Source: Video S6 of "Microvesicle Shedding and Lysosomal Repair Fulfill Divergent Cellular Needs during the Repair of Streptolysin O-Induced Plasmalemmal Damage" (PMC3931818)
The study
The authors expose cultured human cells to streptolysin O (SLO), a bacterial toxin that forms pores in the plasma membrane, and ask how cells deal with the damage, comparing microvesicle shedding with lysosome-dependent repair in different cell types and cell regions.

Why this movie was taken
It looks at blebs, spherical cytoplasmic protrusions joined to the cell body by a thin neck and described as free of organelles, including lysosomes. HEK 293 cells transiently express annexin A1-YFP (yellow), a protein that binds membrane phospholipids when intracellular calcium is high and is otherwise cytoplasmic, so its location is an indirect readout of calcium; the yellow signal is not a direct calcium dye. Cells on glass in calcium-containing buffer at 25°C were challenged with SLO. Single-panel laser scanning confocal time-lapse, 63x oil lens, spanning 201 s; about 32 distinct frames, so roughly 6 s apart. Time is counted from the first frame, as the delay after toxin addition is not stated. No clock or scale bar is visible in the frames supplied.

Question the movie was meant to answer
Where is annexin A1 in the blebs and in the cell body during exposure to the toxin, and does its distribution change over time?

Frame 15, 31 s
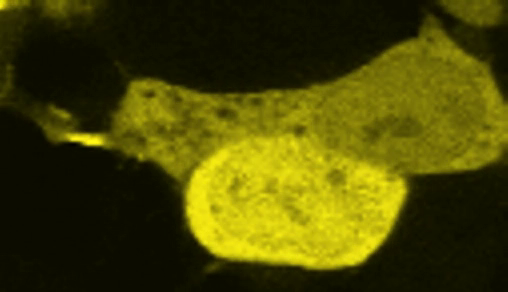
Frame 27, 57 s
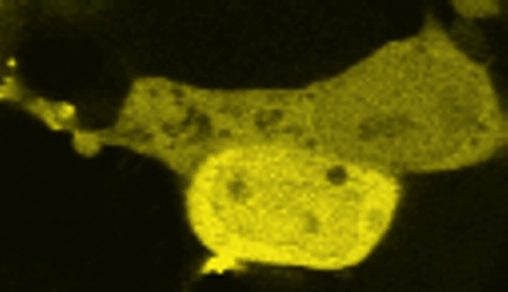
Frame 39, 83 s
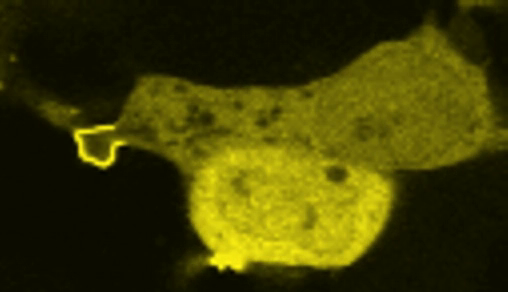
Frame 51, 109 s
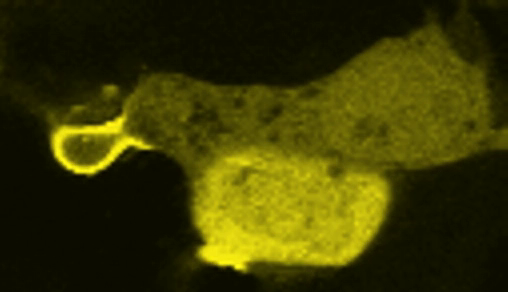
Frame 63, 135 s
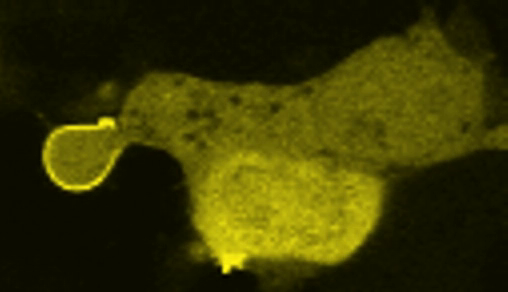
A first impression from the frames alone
Annexin A1 binds and leaves one small compartment repeatedly, with abrupt onset and slower, irregular release. Frames: the process holds a bright streak at 31 to 50 s and is an evenly filled bleb at 57 s. A rim is then present at 83 to 120 s, 135 to 138 s and 162 to 184 s, with rim-free filled states at 131, 142 to 159 and 188 to 201 s. Each rim onset is complete within about one distinct frame around most of the bleb. Release takes several frames in the first and third cycles. Bound periods (about 40, 7 and 25 s) and free periods differ, so there is no fixed clock. Established: annexin A1 binding is calcium dependent and reversible. Inference: the bleb crosses a calcium threshold steeply and several times. Candidates are successive pore insertion and repair, flickering or closing pores, host channels, or release from stores reaching into the neck. Steep onset with variable duration looks more like random breach events plus clearance than a regular oscillator.

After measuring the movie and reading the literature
Repair protein repeatedly binds one toxin-exposed bleb
In one cell bubble exposed to a bacterial toxin, the repair protein annexin A1 lined the membrane in three separate runs of images, one of them a single image, and returned to the fluid after each, so one return need not mean that the bubble stays repaired.

The decisive tests, a calcium dye, a permeability dye and a z-stack, cannot be run on this movie. Why annexin returns repeatedly is therefore untested.

Annexin A1 binds the plasma membrane when calcium is high and leaves when it falls. The source paper takes one return in a bleb as evidence that toxin pores have been eliminated. In this bleb I count three rim runs among 32 distinct images: frames 39-54, frame 63 alone, and frames 75-84. Rim/lumen ratios are 2.2-5.1 in these and 0.86-0.98 in rim-free images; frame 57 is mixed. An earlier streak is too thin to classify.

Is this binding or focus? In run 1, cytoplasm beside the neck falls from 1.01 to 0.67 of the distant body and returns to 1.02. Run 3 shows a moderate dip, 1.04 to 0.83, then 0.97. Run 2 (0.96) is inside the rim-free spread, and 0.86 occurs with no rim at frame 93, so this measure does not support run 2. Other results favour focus or movement: the bleb is larger in rim images of runs 2 and 3, edge sharpness falls as run 1 starts, and the nearby-dot measure is unsteady. Against focus alone, rim-free discs lack a bright limb, although a slightly off-centre cut through a coated sphere should keep one. I favour real repeated binding, most securely for runs 1 and 3.

The kinetic claim is not supported as written. Two of three onsets fit within one image, but run 3 starts partial. Release has one mixed image, none, and a two-image partial refill. With 6.3 s sampling, saturated rims and three events, abrupt versus slow, or random versus oscillating, cannot be decided.

Repeated cycles in one bleb were found in none of the five other movies opened. One, S5, clearly shows single reversible events; S3 is uncertain. S2, S4 and S8 were sampled sparsely.

Figure 5 shows this bleb only in its last round, plus a second bleb with one cycle. I found no description of recurrence in the passages read. The nearest paper opened is the source itself; what remains new is three rim runs in this one bleb. A likely precedent on blebbing was not reachable. Successive leaks are the leading inference, about even odds. The useful caution is narrow: in this bleb, annexin return was not final.

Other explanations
1. Focus or bleb movement makes the rim vanish (about 12% for the whole pattern, about 20% for run 2). For: larger radius in rim images; fainter neck without a rim; edge sharpness drop at run 1 onset; unsteady dot maximum; run 2 is one image with lumen (90) close to body (83). Against: no limb brightening in rim-free discs; neighbour depletion and recovery in run 1; distinct partial states. Real swelling, and threshold bias from a brighter edge, could also enlarge the radius. The sharpness strip overlaps depleted cytoplasm, which may lower it. Needs volumetric imaging; cannot be run.
2. One lasting leak with calcium hovering near threshold as extrusion, neck diffusion and bleb size vary (about 25%). For: partial plateau at f81-84. Against: rims vanish fully between runs. Needs a calcium dye; cannot be run.
3. Store release or host channels (about 10%). For: could recur. Against: annexin A1 is reported to need >10-20 uM calcium, and the distant cell body shows no rim. Untested.
4. Duplicated or spliced images (<2%). Duplicates exist and lengthen run 2 on display, but do not create it.
5. Shedding removes annexin. For: small bright dots near the neck. Against: lumen rises when the rim goes. Some shedding may coexist.

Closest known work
Nearest opened: PMC3931818, the source. Same bleb and probe, single translocation and return described; what is left as new is that this one bleb shows three rim runs.
PMC6024578, opened at keyword passages only: review of annexin clogging and bleb/shedding repair, annexin A1 threshold >10-20 uM; no repeated cycle in one compartment in those passages. It cites Babiychuk 2009 and Keyel 2011, neither opened.
PMC4946917, search opening only, not opened: fast repetitive membrane translocation of PKC in beta cells; different protein and trigger.
PMC8926344, PMC12847973, PMC5696365, PMC7565960, search openings only: annexin or calcium-dependent repair; recurrence not mentioned there.
Babiychuk 2011, 'Blebbing confers resistance against cell lysis', recalled from memory and not returned by search: a likely precedent, untested.

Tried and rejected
Automatic segmentation included neck and neighbours, so hand-centred profiles replaced it; the f27 centre missed the bleb. Section totals could not separate focus from release. The lumen decay fit (tau about 23 s) spans run 2 and is dropped. The bright-dot maximum was rejected as a focus control because other bright material enters its box. The S3 border measure stayed flat (0.88-0.99) despite visible brightening, so its null does not count; the S3 right-edge rise (about 0.4 to 1.5, then 0.7, later 0.9-1.0) is confounded by movement. The thin-bright-pixel count is dominated by debris in S3 and S5. My earlier statements that neighbouring cytoplasm follows all three rims and that focus was steady were too strong and are withdrawn. First call failed on an import.

